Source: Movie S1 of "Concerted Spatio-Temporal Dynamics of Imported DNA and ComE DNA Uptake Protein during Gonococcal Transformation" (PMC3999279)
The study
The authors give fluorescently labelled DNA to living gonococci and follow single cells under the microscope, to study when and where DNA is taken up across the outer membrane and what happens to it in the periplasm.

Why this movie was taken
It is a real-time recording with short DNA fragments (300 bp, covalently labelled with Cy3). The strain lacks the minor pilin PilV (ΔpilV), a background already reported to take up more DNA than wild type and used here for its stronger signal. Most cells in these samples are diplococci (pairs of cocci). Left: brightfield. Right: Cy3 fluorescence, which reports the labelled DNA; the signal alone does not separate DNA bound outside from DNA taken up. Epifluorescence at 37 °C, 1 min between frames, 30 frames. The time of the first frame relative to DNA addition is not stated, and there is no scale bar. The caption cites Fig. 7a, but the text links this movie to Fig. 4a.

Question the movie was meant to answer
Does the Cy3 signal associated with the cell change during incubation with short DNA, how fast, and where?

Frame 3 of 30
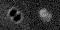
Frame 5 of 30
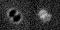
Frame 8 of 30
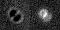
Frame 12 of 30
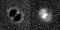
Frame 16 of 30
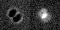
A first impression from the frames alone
The septal DNA store forms only after the lobes have loaded. Frames: at frame 3 both cocci are clearly labelled, yet the junction is no brighter than the first coccus. A patch appears there from frame 4, is compact and dominant by frames 11-12, and keeps enlarging while the lobes are level. Frame 3 acts as an internal control: overlap of two evenly labelled envelopes should already give a septal band, so something specific to the septum must follow. Inference: delayed local retention (for example ComE-DNA clustering once enough DNA is inside), uptake biased to the septum, or slow entry of DNA into a narrow external cleft. Established: ComE binds DNA in the periplasm, and in the same study ComE gathers at a junction after DNA is added. The delay is the informative part, because a threshold for clustering and slow access to a cleft predict different dependence on DNA dose.

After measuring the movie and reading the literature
DNA gathers at the septum after cell outline
In the one pair of gonococci filmed with short DNA, the label first outlines both cells and then builds up more slowly and to a higher level at the wall between them, as the paper already reports; whether that build-up starts at once or a minute or two late cannot be told from this movie.

When gonococci are given short labelled DNA, it crosses the outer membrane and is held in the periplasm. Does the wall between the two cocci fill together with the rest of the envelope, or more slowly? First the limits: there is one filmed cell, the display clips, and no DNase, uniform marker or dose series accompanies the movie, so location inside the cell and mechanism are untested here.

In this one diplococcus the septum fills more slowly. At frames 2-3 both cocci are labelled and the junction is no brighter than the brighter coccus. From frame 4 it is brighter, and septum over mean lobe climbs from about 1 to 1.9 by frame 10 while the lobes level off around frames 6-8. This held in 9 of 9 choices of region and registration. Fixed overlap of two labelled envelopes cannot give a changing ratio, so that part of the finding stands.

'Only after the lobes have loaded' is too strong. The junction gains signal from the first interval and a plain rise without delay describes its total brightness. The delay of the excess above overlap is less certain than I first held: it is zero if overlap adds nothing beyond the lobe level, but one to two minutes if overlap adds 20-30 per cent. A low threshold for ComE-DNA clustering is therefore neither shown nor excluded; delays of three minutes or more fit worse. Steady collection at a constant rate also fails after about frame 11, so the septal store fills up. Simulated even shells give anything from no septal band to a strong one, so frame 3 is no absolute control. Late enlargement is partly clipping, though the published pseudocolour still brightens.

The best account is retention or gathering of imported DNA in the periplasm at the septum. At population level, DNase-treated cells have their brightest 300 bp foci there, and signal does not rise in pilQ, pilT or comE mutants. Movement to the septum and slow uptake there remain unseparated; the early dip fits both. Two of five other movies show a late central focus, with ComE and with 3 kbp DNA; the two 10 kbp movies do not show a dominant one, and a lone coccus also forms ComE foci.

The finding is the authors' own: the abstract has DNA recruited to the septum after import, the discussion says several minutes for 300 bp, and Fig. 4a shows this cell doing it. Pneumococcus also gathers short Cy3-DNA at midcell. What is left is modest: the paper's single time constant may blend two pools, which unclipped data from many pairs could test.

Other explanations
1. Overlap of two evenly labelled envelopes alone: predicts a constant ratio; the change rejects it. It may supply an unknown share of the band: simulated septum/mean runs from about 1.0 to above 2 with radius, blur and septum closure, so frame 3 is not an absolute control. 0.05 for the change.
2. Threshold-triggered ComE-DNA clustering: predicts a lag. Lags of 3 min or more fit worse in the joint fits, but a 1-2 min lag in the excess fits equally well or slightly better for some overlap values, so a low threshold is not excluded. ComE-mCherry does collect at DNA foci. 0.12.
3. Slow access of external DNA to the cleft: fits the frame-2 dip (0.70-0.85 of the brighter lobe in 9 of 9 ROI choices). DNase-resistant septal foci and pilQ/pilT/comE dependence speak against an external final store; slow uptake through the cleft remains open. 0.1.
4. Division or tilt: lobe spacing grows 6.2 to 7.3 px over 30 min, only to about 6.7 by frame 8, while the ratio has risen about 70% since frame 2. 0.04.
5. Display: a monotonic display cannot reverse septum and lobe rank; clipping limits late ratios and area. 0.04.

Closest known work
PMC3999279 (source, opened): same cell, same sequence of outline then septum; lacks separate septum and lobe kinetics. PMC3764208 (opened, passages): in Streptococcus pneumoniae 285 bp Cy3-DNA, ComEA and EndA gather at midcell, Cy3 foci at midcell 10-11 min after contact; differs as Gram-positive, surface-bound DNA and uptake itself at midcell. PMC3879209 (opened, passages): Vibrio cholerae ComEA-mCherry is even and forms foci after DNA; no septal store. PMC8262900 and PMC6877725: abstracts only. Left as new: only the separate time constants, in one clipped cell.

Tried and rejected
Constant ratio: rejected. My first reading, a steady sink with no lag: withdrawn as a firm claim; it overshoots from frame 11, and its lag depends on the overlap assumed. Absolute expected ratio from simulated shells: undecided. Ratios in early 10 kbp frames: noise or single spots, not read as septal delay. Late area growth in the movie: not separable from clipping. Searches found no separate septum and envelope kinetics.

